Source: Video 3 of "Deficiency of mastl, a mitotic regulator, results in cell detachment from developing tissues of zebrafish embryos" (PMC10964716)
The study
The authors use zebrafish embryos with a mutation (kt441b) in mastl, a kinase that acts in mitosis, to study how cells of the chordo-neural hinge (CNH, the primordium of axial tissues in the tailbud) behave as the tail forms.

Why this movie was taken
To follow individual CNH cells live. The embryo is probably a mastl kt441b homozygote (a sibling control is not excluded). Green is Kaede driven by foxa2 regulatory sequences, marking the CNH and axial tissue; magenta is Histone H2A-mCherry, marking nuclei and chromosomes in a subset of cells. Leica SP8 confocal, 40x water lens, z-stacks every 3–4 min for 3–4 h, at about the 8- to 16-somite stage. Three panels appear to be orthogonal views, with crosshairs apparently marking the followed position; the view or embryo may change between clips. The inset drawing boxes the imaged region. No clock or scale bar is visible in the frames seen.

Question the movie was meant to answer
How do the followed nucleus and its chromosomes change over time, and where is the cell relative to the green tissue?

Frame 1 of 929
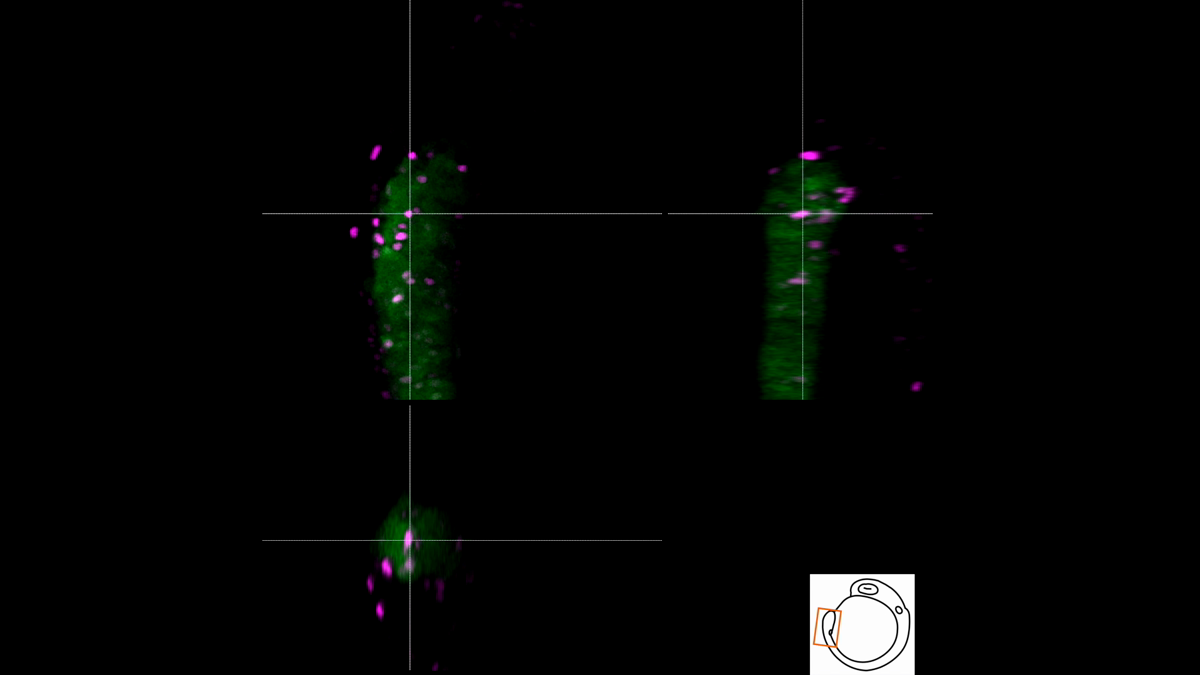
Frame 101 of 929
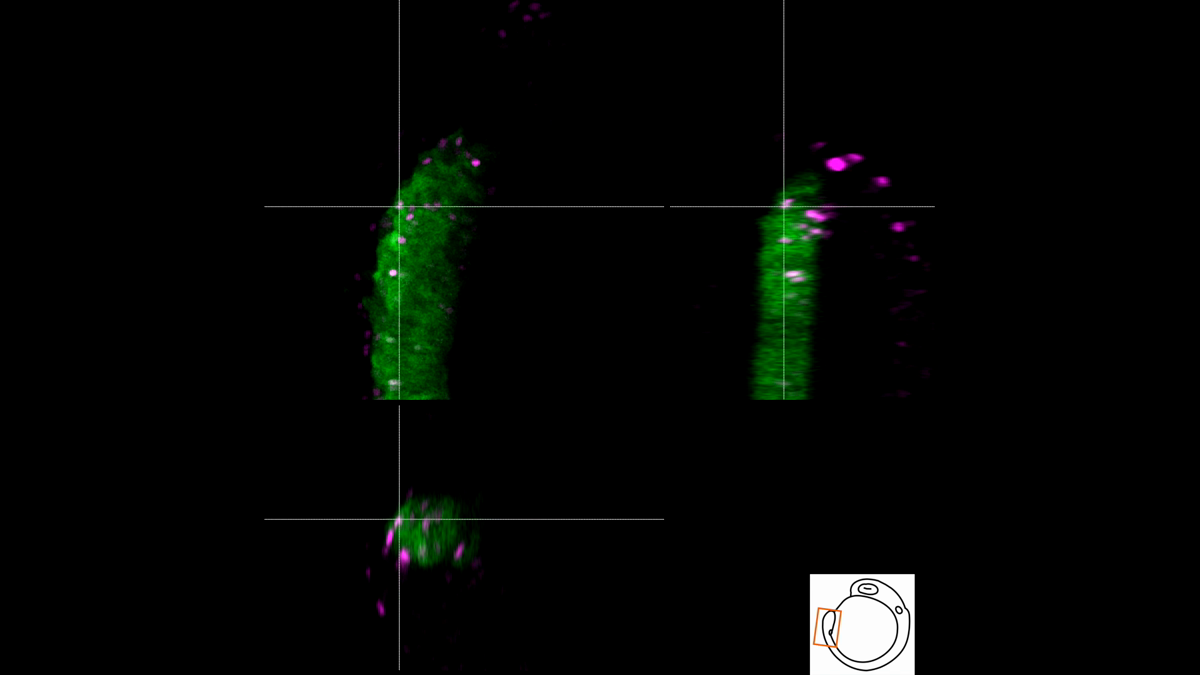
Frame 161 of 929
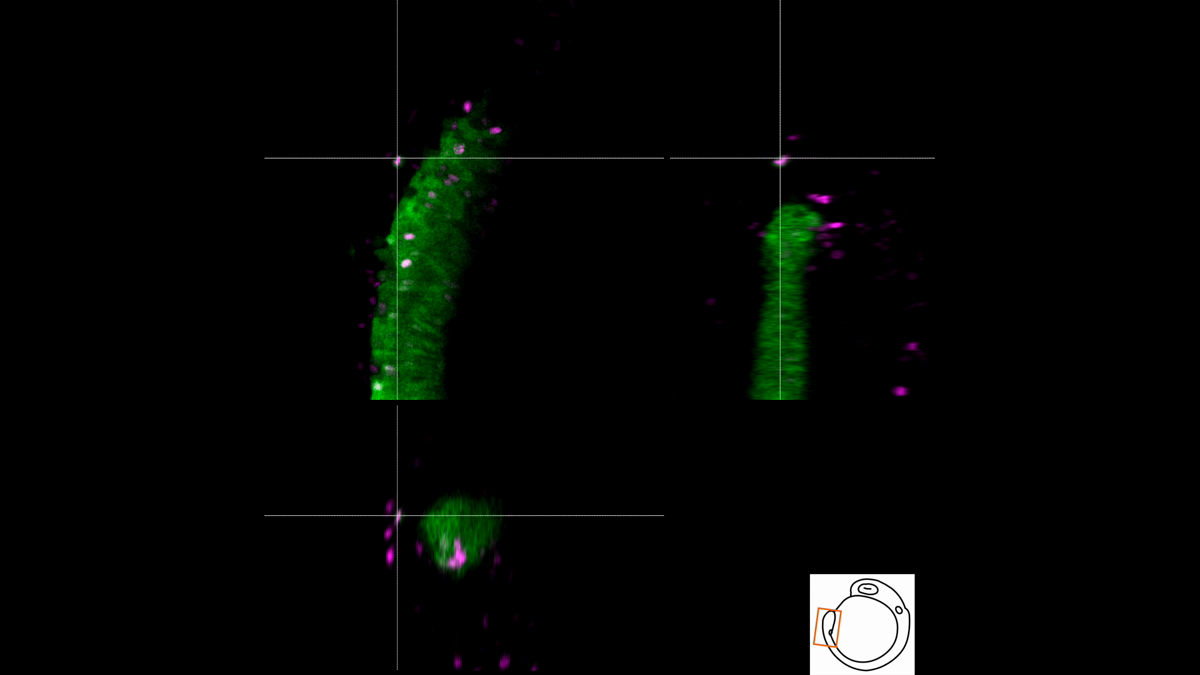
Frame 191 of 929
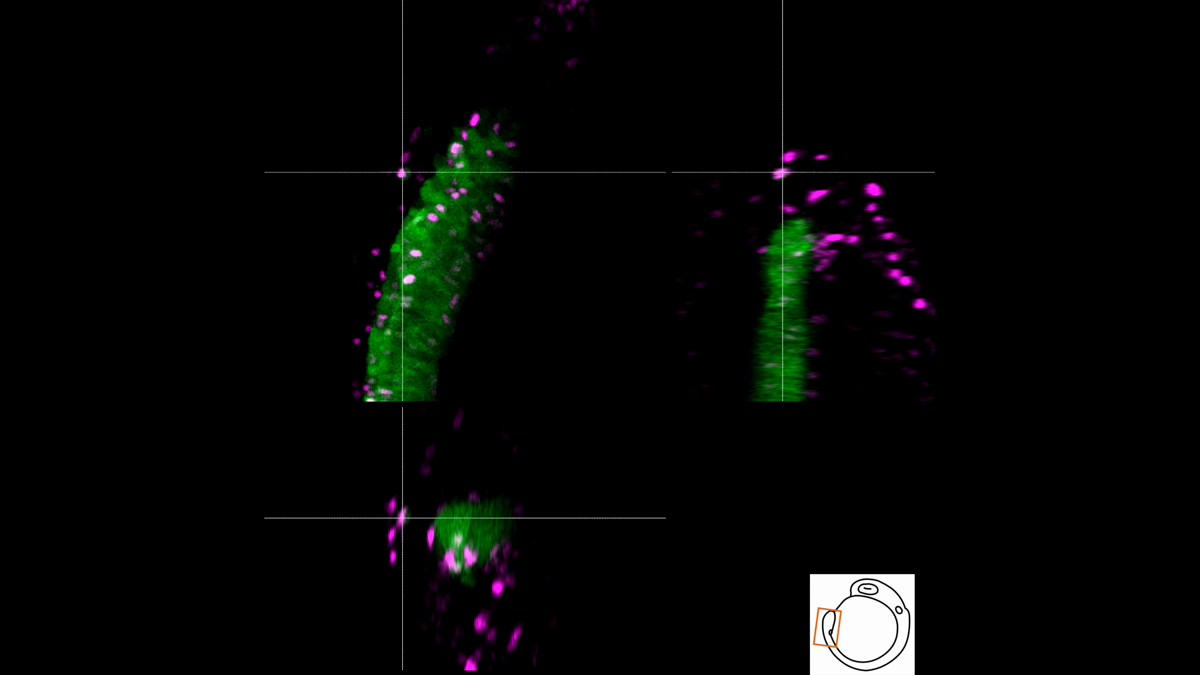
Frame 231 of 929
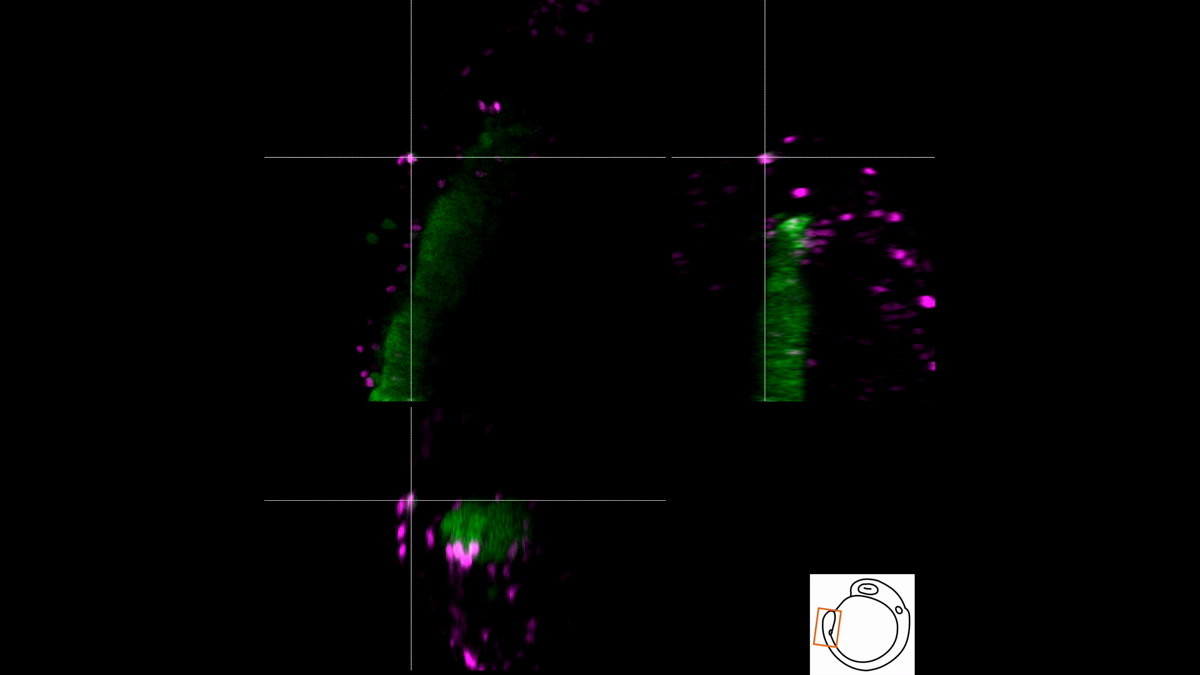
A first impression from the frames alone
Chromatin separates into unequal-looking products, and the compact one then leaves the axial primordium. Seen: compact chromatin stretches. Around 41-61, small bright pieces lie apart from a larger mottled mass. The followed piece is lobed, then becomes one small compact body while moving from inside the rod to its lateral edge. No metaphase plate is resolved. Established: Mastl loss can cause missegregation and failed cytokinesis. Inference: a faulty or unequal mitosis may precede the exit, linking a mitotic defect to failure to stay in the midline tissue. A normal division with one daughter partly out of plane is still possible.

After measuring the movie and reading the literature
Faulty division precedes two sisters leaving tissue
In a fish embryo lacking a cell-division enzyme, one tail-tip cell splits its chromosomes untidily into pieces that look unequal, and both resulting cells, not only the compact one, then drop out of the midline tissue; the paper already shows this very cell.

The movie follows one cell of the chordo-neural hinge in what the paper calls a mastl homozygote. The first reader saw its chromatin break into unequal-looking products, after which a compact one left the green axial rod.

What could not be shown comes first. Equal or unequal chromosome content needs the original stacks. My substitute, area at half maximum, does not clear the sibling control: the two daughters of the normal division in Video 6 differ by 1.41 and 1.33 at two time points, against 1.49 for the mutant pair in early unsaturated frames. Just after the split the larger-looking daughter is larger in XY in only 5 of 8 time points. Inequality is therefore an appearance, later fairly steady (68, 60 and 72 of 85 time points in the three panels), in one pair.

The event itself is real. At frame 51 two small pieces lie apart from a larger mottled mass. Video 2 settles what that mass is: it matches this movie until the daughters part, then its crosshair follows the mass. The mass is the sister, not a neighbour.

It is not only the compact product that leaves. Both daughters do, 2 of 2: the one followed here clears the rod by about frames 131-151, its sister by about 231. The paper says the sister later returned.

The source paper reports all of this. Its text describes division 'into two unequal clumps' in cells that detach. Figure 5C is this very cell: its dashed oval encloses the pieces and the mass, and its two rows follow the two daughters. Figure 3 classifies missegregation against siblings. Supplementary Figure S3 counts daughters, 10 detached after division and 2 that divided after detachment, so the paper's twelve are not twelve independent mothers. Among the five other movies none is an independent repeat of division then exit: Video 2 is the sister, and Videos 4 and 5 show one cell dividing after it has left.

The nearest other paper I opened finds the same segregation defect in mouse cells without Mastl, but with failed cytokinesis and no tissue to leave.

The sequence, faulty mitosis and then exit, is supported in this one division and is the authors' own conclusion. Cause is untested: missegregation, late mitotic exit and long rounding come together. Nothing about the sequence is new. That the smaller-looking daughter left first and stayed out is one pair, and no more than a remark.

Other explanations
1) Normal division with one daughter partly out of plane: about 5%. For: one plane exaggerates inequality, and the sibling control shows comparable apparent size differences. Against: separate pieces at frame 51, long-lasting compact chromatin afterwards, and the authors' full-stack reading of this cell as aberrant. 
2) Faulty but equal division: about 30%. For: control ratios and early 5 of 8 in XY. Against: size order kept in 60-72 of 85 time points in three panels. 
3) Mottled mass is a neighbour: about 1%. Against: Videos 2 and 3 share the mother and part onto the two bodies; Figure 5C puts both in one oval. 
4) Dying, fragmenting cell: about 1%. Against: both followed to the ends of the films. 
5) Exit unrelated to mitosis: not excluded by this film (1 division). The paper's 12 of 12 tracked detached cells being mitotic, against one detached non-mitotic cell in 5 siblings, argues against it; but Supplementary Figure S3 counts daughters (10 after division plus 2), so 12 is not 12 independent mothers.

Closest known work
PMC10964716 (source, opened): same cell, same claim; nothing is left as new about the sequence. Nearest other paper opened: PMC5025047 (passages): Mastl-null mouse fibroblasts progress with misaligned chromosomes, over 90% with anaphase bridges, and fail cytokinesis; same segregation defect, but no tissue to leave and no separated daughters. Abstracts in search results only: PMC7605441 (Mastl loss, segregation errors), PMC6224566 (Src-transformed zebrafish cells extrude using mitotic machinery), PMC5714947 and PMC8043752 (removal of unstable or aneuploid Drosophila cells).

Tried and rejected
Absolute-threshold areas were unstable as neighbours merge and the crosshair cuts the object. Half-maximum areas are steadier, but the sibling control gave ratios near those of the mutant and saturation affects about half the pairs, so the Wilcoxon values of a check are dropped: they treat repeats of one pair as independent. Crosshair-to-Kaede distance failed after about frame 230. Figure minutes do not map onto movie frames at one constant interval, so no clock times are claimed.

